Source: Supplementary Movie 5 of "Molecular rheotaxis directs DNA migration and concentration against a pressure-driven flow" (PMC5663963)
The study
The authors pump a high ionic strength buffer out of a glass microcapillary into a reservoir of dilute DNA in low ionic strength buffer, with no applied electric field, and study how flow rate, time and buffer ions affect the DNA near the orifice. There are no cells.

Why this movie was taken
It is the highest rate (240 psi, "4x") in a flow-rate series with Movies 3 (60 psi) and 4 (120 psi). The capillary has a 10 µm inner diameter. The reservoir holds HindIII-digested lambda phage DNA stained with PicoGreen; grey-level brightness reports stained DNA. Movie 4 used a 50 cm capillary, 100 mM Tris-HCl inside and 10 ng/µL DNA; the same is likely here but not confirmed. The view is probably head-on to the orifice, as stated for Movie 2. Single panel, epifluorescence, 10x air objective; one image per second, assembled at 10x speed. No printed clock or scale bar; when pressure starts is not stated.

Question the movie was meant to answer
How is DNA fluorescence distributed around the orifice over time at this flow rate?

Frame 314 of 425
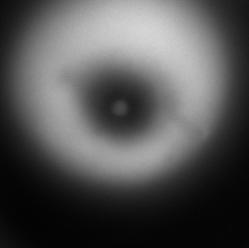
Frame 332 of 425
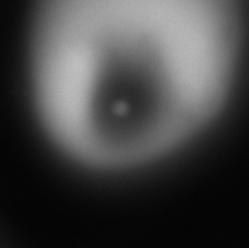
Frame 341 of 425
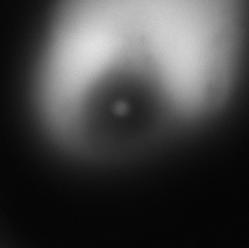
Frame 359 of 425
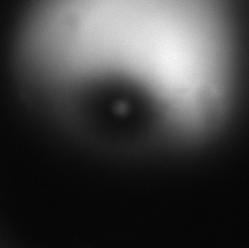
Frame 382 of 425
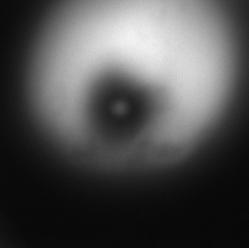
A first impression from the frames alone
Trapped DNA slides around the orifice while staying at a similar distance from it. Frames show the brightest region moving from one flank (332–348) across the rich side to the other (359), then back toward the middle of the rich side (370–382), while the dark gap stays in place around the bore. Inference: the outflow and inward-drift balance restores DNA position in radius but hardly at all in angle, so a weak crossflow can herd the captured DNA. This would be a basic property of such a point-source trap and a possible way to steer collected DNA. Fading of one lobe while another brightens could mimic sliding.

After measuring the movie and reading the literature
DNA ring opens and partly refills
In one movie, a ring of DNA around an outflow hole emptied on one side and partly refilled, with two bright lobes changing separately rather than one clump sliding across; a sideways push by the liquid fits much of the motion but was never tested.

Untested first: no crossflow was imposed and no neutral tracer or labelled DNA was present, so the cause cannot be settled here. The finding rests on one complete event in one movie; 0 of 3 other flow movies analysed show it.

At 240 psi, DNA collects as a lopsided ring around the outflow. From about frame 318 the lower side empties, reaches a minimum near 352-356, and partly refills by 382. This is real: the bore hardly moves and no frames repeat.

The reader saw one bright region pass from the left flank to the right and back. Following each bright lobe gives a different account. The left lobe does slide up the ring, 168 to 99 degrees over frames 320-352. A second lobe already sits at the upper right, stays within 30-51 degrees, and brightens to 228. The brightest point jumps from 108 to 45 degrees because one lobe overtakes the other. That is partly what the reader said would refute the idea. The later return drift, 48 to 72 degrees, is as described.

A sideways push fits much of the motion. A translation-like pattern beats rotation in 13 of 16 frame pairs, with opposite sign during opening and refill, and the flanks move in opposite angular senses in 11 of 16. Against it: in 5 of 16 both flanks move the same way, rotation wins in 3 of 16, radial and tangential motion imply different pushes at frames 332-348, the dipole model has one more free parameter, and similar motion occurs earlier while the ring is closed. Brightness change alone can also fake flow. Dark flecks moving down both sides were judged by eye only.

Distance from the orifice is not well kept. At 45 degrees the peak moves between 62 and 93 pixels; inner-edge scatter rose at 5 of 8 angles and fell at 3. The gap also changed brightness.

I infer, at 0.6, that a passing movement of liquid displaced the cloud. A radially symmetric trap has no restoring force in angle, so easy angular movement is expected from symmetry. Stiff radius with free angle is not shown. Local brightening is a live rival, since dye signal depends on salt.

The source paper, the nearest paper opened, reports donut formation and infrequent dislodging; in the parts read it does not describe this partial, recovering opening. Seven searches found no match. This is a modest, single-event result.

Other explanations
(a) One body of DNA slides from left flank to right flank at fixed radius: 0.1. For: left lobe migrates about 69 deg; f346-354 flow is clockwise on both sides. Against: separate right lobe throughout f326-352; maximum jumps; radius changes (8, 16, 26).
(b) In-place gain and loss, from new capture or salt-dependent dye brightness, as the main cause: 0.15; likely contributes to the right lobe. For: that lobe stays at 30-51 deg while brightening 144 > 228; the authors warn that fluorescence is affected by salt-dependent dye binding (Supplementary Fig 3 caption); false flow in the synthetic gain test (15). Against: edge shifts and flecks.
(c) Outflow fluctuation, partial blockage or out-of-plane tilt seen in projection: 0.15. For: gap brightness and inner radius change (16, 26). Against: at f332 the inner edge is further out at the top and further in at the left, more a shift than a shrink.
(d) Solutal or thermal convection as the source of the sideways motion: a sub-case of the main account, not separable; the paper's model neglects natural convection (28).
(e) Stage motion or splice: excluded by bore position and smooth frame differences (1).

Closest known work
Nearest: PMC5663963 (source, opened in parts). Same donut trap, and high flow said to destabilise the bolus. What is left as new is only the partial, recovering opening and the separate behaviour of two lobes, seen once. PMC10416570 (opened, keyword passages): colloids focus into stripes under salt gradients; no point source, ring or crossflow. PMC6102267 (opened, keyword passages): micropipette suction trap for membrane molecules, with a ring formed by exclusion; different mechanism. PMC4500946 (listing only, not opened): theory of a two-aperture microfluidic probe, a lead only. Eight searches (23-25, 31-33, 36) gave seven result lists in all with no matching report: the searches are checks, so the correct count is seven.

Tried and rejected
Drift, duplicates, saturation, splicing: rejected (1). Single-peak tracking (8) was misleading and was replaced by following each local maximum (26). Optical flow recovers synthetic rotation and translation but also invents motion from in-place gain, so it is not proof of transport (15). Constant radius: rejected on the bright side, not at 0, 270 or 315 deg (16). Light budget as proof of return from outside the field: inconclusive. Not done: tracking of dark flecks, angular analysis of Movie 2, a simulation with crossflow.

